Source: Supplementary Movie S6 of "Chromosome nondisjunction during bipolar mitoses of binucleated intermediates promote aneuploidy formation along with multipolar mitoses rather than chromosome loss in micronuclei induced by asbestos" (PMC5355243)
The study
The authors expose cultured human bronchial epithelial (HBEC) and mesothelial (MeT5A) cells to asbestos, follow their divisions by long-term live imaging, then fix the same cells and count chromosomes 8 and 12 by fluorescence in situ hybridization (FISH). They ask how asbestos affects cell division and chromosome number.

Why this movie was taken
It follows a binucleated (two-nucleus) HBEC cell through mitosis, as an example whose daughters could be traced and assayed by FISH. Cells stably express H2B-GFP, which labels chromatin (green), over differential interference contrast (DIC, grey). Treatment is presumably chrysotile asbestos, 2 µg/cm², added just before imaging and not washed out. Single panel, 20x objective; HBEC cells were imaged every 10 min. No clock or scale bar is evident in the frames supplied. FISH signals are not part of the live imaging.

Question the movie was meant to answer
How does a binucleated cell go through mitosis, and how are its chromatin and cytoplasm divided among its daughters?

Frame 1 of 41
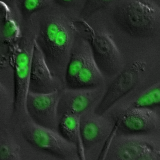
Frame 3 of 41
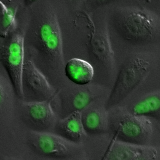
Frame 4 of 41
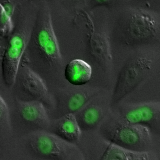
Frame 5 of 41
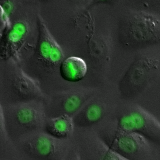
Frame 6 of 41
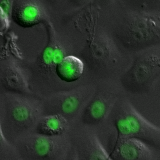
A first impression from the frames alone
Pooled chromosomes pass through a three-armed figure and become one bar within a single 10 min interval. Frames show a lumpy chromatin mass (3), a Y-like figure with three arms (4) and then one narrow bar with a faint off-plate speck (5). Established knowledge: a Y-shaped plate is typical of three active poles, and clustering extra centrosomes into two can leave kinetochores attached to both poles, a fault the checkpoint misses. Inference: this cell may have been briefly multipolar and then clustered its poles. That would be a route to aneuploid daughters from a division that looks bipolar. A late arm of congressing chromosomes, or two incompletely mixed genomes each forming part of a plate, would look the same.

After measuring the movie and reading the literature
Two-nucleus cell's chromosomes briefly form three arms
As one two-nucleus lung cell entered division its chromosomes briefly formed a three-armed figure, became one bar about ten minutes later, and then waited over two and a half more hours before splitting in two, but the movie cannot show whether the division machinery ever had three poles.

The movie has no label for spindle poles, centrosomes or kinetochores, so the first reader's mechanism cannot be tested here. What can be seen is the chromatin of one cell.

When this two-nucleus bronchial cell enters mitosis, its two chromosome sets join in a three-armed figure. Three lobes are measurable in frames 3 and 4 and two in frame 5, 10 min later. No frames are repeated. Two details change. The third arm is still faint in frame 5, in nearly its frame-4 direction, so it shrinks rather than vanishes. And frame 5 is not the final plate: the figure broadens in frame 6, appears as a round disc in frame 10, and is narrowest in frames 13-19. Anaphase comes at frame 21, about three hours after nuclear breakdown.

The comparison is thin. The other binucleated bipolar division (S3, 1 of 1) shows a similar but weak three-armed figure before a bar. S5 keeps a Y until it divides in three. Neither mononucleated cell (0 of 2) shows a third arm. Against a special state, S1 in prometaphase has solidity and off-bar share close to those of frame 4, and the lobe test is weak even in S5. Extra poles that group into two are my leading reading at about 45%, a late-arriving arm about 35%, and two unmixed chromosome sets about 15%.

The causal step is weaker, about 10%. This cell did missegregate: Figure 2A(b) shows daughters with six and two copies of chromosome 8. But cytochalasin binucleates, which should carry the same extra centrosomes, show nondisjunction in 2 of 145 HBEC bipolar divisions against 26 of 219 with asbestos. Pole grouping alone would not account for that difference. Faint off-plate spots during the delay, in frames 12-15, 17, 18, 20 and 21, suggest another route, but the detector also fires in S3 and S5, and the last spot lies on the side that lost chromosome 8.

The paper prints the three-armed frame without describing it; the passages read do not discuss pole clustering. The mechanism is known from PMC2719800, and clustering in tetraploid cells from the same laboratory (PMC3208627). What is left as new is one unlabelled example in a cell with typed daughters. Labelled centrioles and tubulin in asbestos and cytochalasin binucleates would decide it.

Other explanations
(1) Late-congressing arm on an always-bipolar spindle: about 35%. For: remnant in the same direction in frame 5, smooth decline of off-bar share. Against: distinct third lobe, not seen in S1 frame 3.
(2) Two incompletely mixed chromosome sets each forming part of a plate: about 15%. For: two nuclei in frame 2, similar figure in binucleated S3. Against: nothing decisive; not separable here.
(3) Projection of one tilted or folded plate: about 5%. For: the plate later turns (frame 10). Against: a flat disc should not give three lobes (angular CV 0.31 in frame 4 vs 0.11 in frame 10); a folded plate is not excluded.
For the later chr 8 error, other than the Y stage: unaligned chromosomes going whole to one daughter (about 30%). For: off-plate spots, delay of nearly 3 h, 6:2 split. Against: spots near detection limit, detector also fires in S3 and S5, and the frame 20-21 spot is on the lower side although the upper daughter gained chr 8. Direct fibre interference (authors' view): not testable in this movie.

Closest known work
Nearest, opened: PMC2719800. Multipolar prometaphases in unstable colorectal cancer cells mostly become bipolar before anaphase and leave merotelic attachments; mitosis is prolonged. Same: proposed route, long mitosis. Differs: labelled poles and kinetochores, cancer cells, no asbestos, no FISH of the same daughters. Left as new: one unlabelled example in an asbestos-exposed HBEC cell whose daughters were typed by FISH.
PMC3208627 (opened; same laboratory): binucleated H2B-labelled cells divide in two or more depending on centrosome clustering. Differs: cytochalasin; no Y-to-bar history tied to daughter karyotype in the passages read.
PMC11287020 (opened): bipolar division after genome doubling ranges from about 10% (HeLa) to 80% (RPE1). Differs: no asbestos.
PMC6422193 (opened): extra centrosomes form transient multipolar spindles that cluster. Differs: Aurora A inhibition.
PMC6359495 (search hit only): delayed alignment raises missegregation.
PMC2770192 (from memory; not in the open collection): not tested.

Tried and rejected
Repeated or spliced frames: none in the main movie. Saturation: arms remain in green minus red, which peaks below 255. Flat tilted plate: unlikely by lobe profile. Solidity and off-bar share as markers of a Y: rejected, S1 prometaphase gives similar values. Off-plate spots as proof of polar chromosomes: not accepted, detector fires in S3 and S5. Frame 20-21 spot as the gained chr 8: wrong side. Y frequency, mono- against binucleated: not testable with 2 and 4 cells.

